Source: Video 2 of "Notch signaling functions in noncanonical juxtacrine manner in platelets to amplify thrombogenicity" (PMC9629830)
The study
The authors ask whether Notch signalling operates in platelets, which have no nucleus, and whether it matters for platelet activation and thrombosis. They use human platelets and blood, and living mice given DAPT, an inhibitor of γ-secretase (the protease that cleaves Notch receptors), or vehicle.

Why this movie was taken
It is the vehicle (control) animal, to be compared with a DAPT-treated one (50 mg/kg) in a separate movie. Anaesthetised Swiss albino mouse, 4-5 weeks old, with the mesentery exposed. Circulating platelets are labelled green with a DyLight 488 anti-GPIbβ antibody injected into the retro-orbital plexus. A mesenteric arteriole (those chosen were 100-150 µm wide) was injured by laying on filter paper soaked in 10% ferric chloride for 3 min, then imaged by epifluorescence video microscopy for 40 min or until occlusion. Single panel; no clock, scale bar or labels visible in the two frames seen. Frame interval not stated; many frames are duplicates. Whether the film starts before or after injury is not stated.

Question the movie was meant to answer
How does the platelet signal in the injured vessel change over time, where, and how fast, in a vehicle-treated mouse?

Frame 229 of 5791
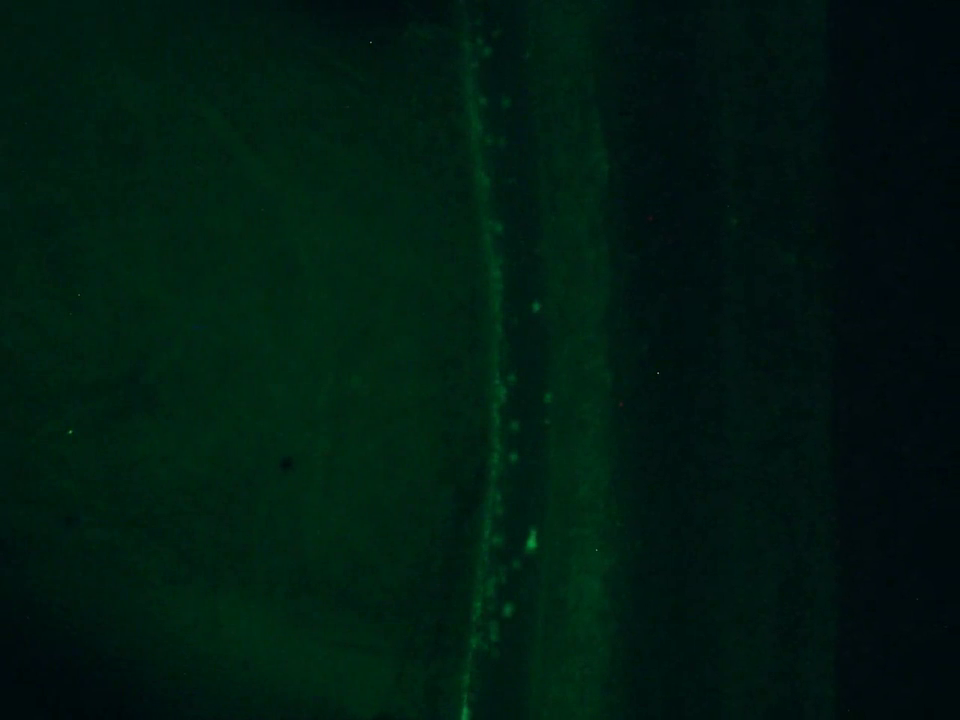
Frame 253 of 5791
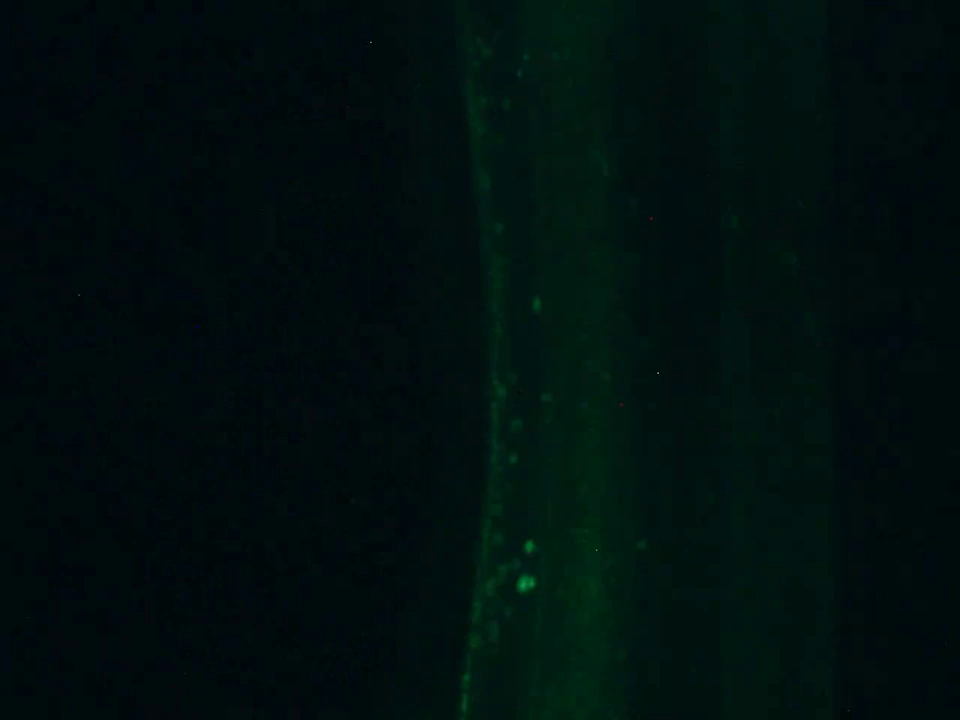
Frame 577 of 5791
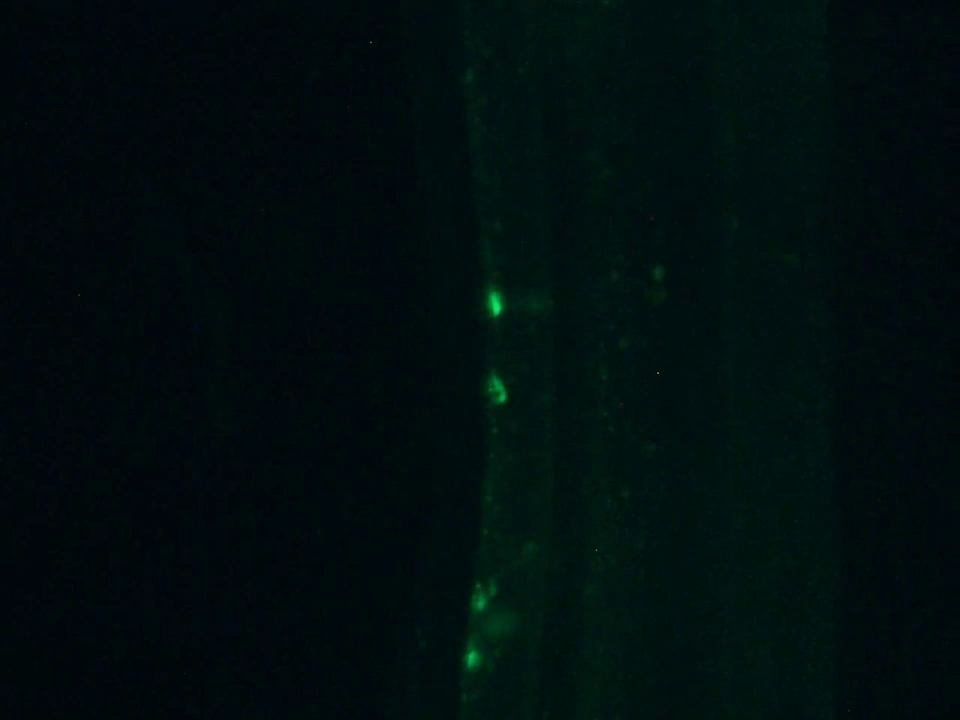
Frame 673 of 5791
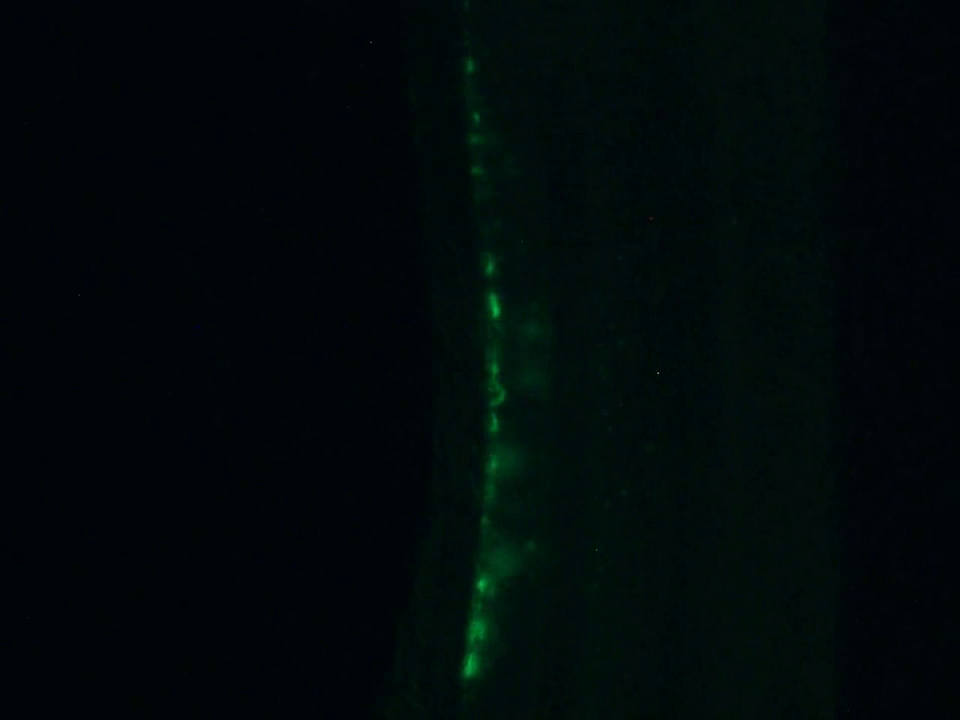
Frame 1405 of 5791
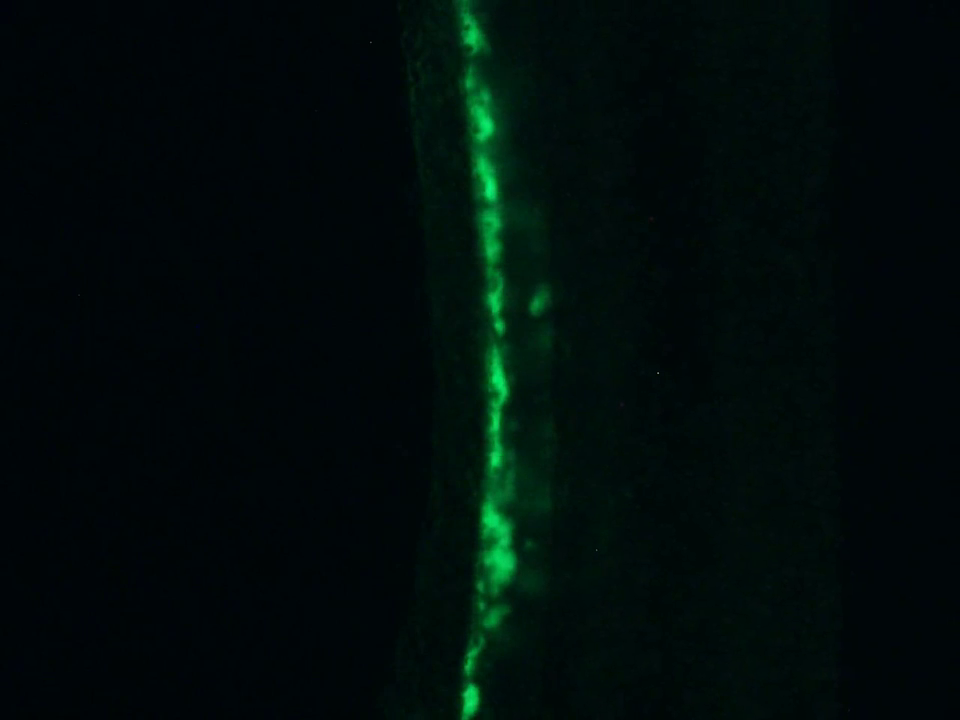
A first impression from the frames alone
The first platelet capture sites appear to be reused hundreds of frames later by the long-lived foci. Seen: at 166, 229 and 253 a focus sits on the inner line at the level where the long-lived focus stands from 1157-1323 to about 3471, with the wall outline unchanged. A second early focus, beside the lower wall at 229-253, matches a tiny focus recurring at 1323-1488, 1653, 2149-2479 and 2645. The later branched aggregate (2645-3306) grows next to it. Both sites look empty or nearly so between about 331 and 992. The notes treated the early foci as embolised and the later ones as new. Inference: each site carries a lasting adhesive patch, such as a bare collagen or von Willebrand factor spot, a dying endothelial cell, a remnant of the first platelets or a branch opening, that re-nucleates after its aggregate leaves.

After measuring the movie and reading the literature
Few early platelet specks persist, then brighten again
In an injured mouse arteriole, two of eight early platelet specks that could be followed dimmed without clearly disappearing and later brightened again at the same place, while five of the eight did not; what holds them there was not tested.

What could not be tested comes first. The idea that a wall patch, or a platelet remnant, draws new platelets to an old site needs staining and single-platelet arrivals; neither is available. A test of whether early foci are special gave weak support: 2 of 8 followed foci brightened again, against 1 of 47 or 5 of 47 control positions depending on the line used.

What is seen is narrower. After ferric chloride injury, platelets first stick as scattered specks. Two of them stand where longer-lived foci stand much later. The upper is at (537,307) in frames 121-231 and (535.5,305) in 1331-1641; the lower at (530,549) and (530,544). These offsets are less than the spot width. Both are matched within 6 px in 8 of 8 later windows, against 0.02-0.09 expected by shifting, though within 4 px both are matched in only 5 of 8, and windows are not independent.

The reader's empty interval is largely a display effect. In frames 331-991 the lower speck is found in 99% and the upper in 93% of samples; the control median is 1%. The upper is missed in four samples in a row, 491-521; averaging recovers a faint peak there, though one control is as bright, so a brief gap remains possible. The kymograph shows two long lines with strong changes in brightness, not two clearly separate episodes. The spots lie 10-20 px inside the far wall line.

The upper spot surged and collapsed to a speck twice while new, then rose ninefold between about 901 and 1141. Partial loss with regrowth on what remains is the simplest account, but bleaching or focus may explain part of the dimming, since five foci fade together. Persistence is not enough: one speck stayed without regrowing, and another faded. The branched aggregate's link to an early focus is not established.

In the DAPT movie 1 of 7 testable early foci did something similar, more weakly; it moved with the tissue by the measured shift, which rules out a camera defect there. One vessel per condition says nothing about DAPT.

The passages of the paper that I read give whole-vessel times and growth rates; Figure 6A includes the spot unmarked. Partial and repeated detachment after ferric chloride is already described in mutant mice, and growth from discrete anchored aggregates in vein wounds. What is left is a small case: two sites in one vessel followed from first capture to later growth.

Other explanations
1. Lasting adhesive wall patch (collagen, von Willebrand factor, dying endothelium), remnant a passenger: about 25%, may coexist. For: fixed place, repeated capture. Against: no site was clearly seen bare and then recolonised. Untested; needs staining.
2. One continuous aggregate, dimming from bleaching, focus or gain, with ordinary later growth: about 25%. For: five foci dim together over 261-461, gain falls at 671. Against: U's 9-fold rise (3.6 to 31, frames 901-1141) comes between the recorded brightness steps.
3. Chance overlap of position: about 3% for U and L jointly, but higher for a general rule, since 2 of 8 against 5 of 47 is not a clear excess.
4. Hot pixel or codec ghost: under 2%. Absent before 111, redrawn after the black frame at 241, fluctuating; in Video 1 moves with tissue.
5. Branch opening: under 5%. No branch seen in the views made; flow not imaged.

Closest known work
Nearest opened: PMC5576334 (passages). After FeCl3 carotid injury in beta3 DiYF mice, parts of or whole thrombi wash away and some 'repeatedly detached'. Same: partial, repeated loss. Differs: mutant platelets, 100-200 um thrombi, no single site followed from first capture.
PMC8445961 (passages): jugular puncture thrombi built on discrete anchored aggregates. Same: growth from separate foci. Differs: fixed venous tissue, no loss and regrowth.
PMC13385270 (passages): platelet tethers stay when the body detaches. Differs: tethers carry minimal GPIb, are about 50-200 nm wide, not seen on collagen; poor fit to a GPIb-beta label.
Left as new: following 2 sites in one vessel (and 1 weakly in another) from first capture, through dimming, to later brightening.

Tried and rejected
Measurements against the reading: (a) regrowth in only 2 of 8 foci, and 1 of 7 in Video 1; (b) control positions also brighten, 1 of 47 or 5 of 47 by offset; (c) with the eight foci of 251-341, matching at 6 px is not significant in 1661-2141 (p = 0.060) or 2151-2651 (p = 0.066); (d) U missed at 491-521 and 881; (e) on the main left wall, early texture correlates with first growth at 461-561 (r = 0.44, lag 0, p = 0.000), but not at 571-661 (r = 0.13, p = 0.089) or 671-791 (r = 0.06, p = 0.269); at 801-1041 r = 0.23, p = 0.013, but best lag 5 px. No rule that early spots predict thrombus sites is claimed.
Not possible: staining, flow direction, shedding between sampled frames, real time (Fig. 6A match too loose), U after the view moved at 3621. Full-movie registration was not done: a lighting change gave a false jump at 251, so positions were compared in the fixed view.
Correction to my first draft: matches within 4 px are 5 of 8 windows, not 6. Searches used open-access titles and abstracts only.

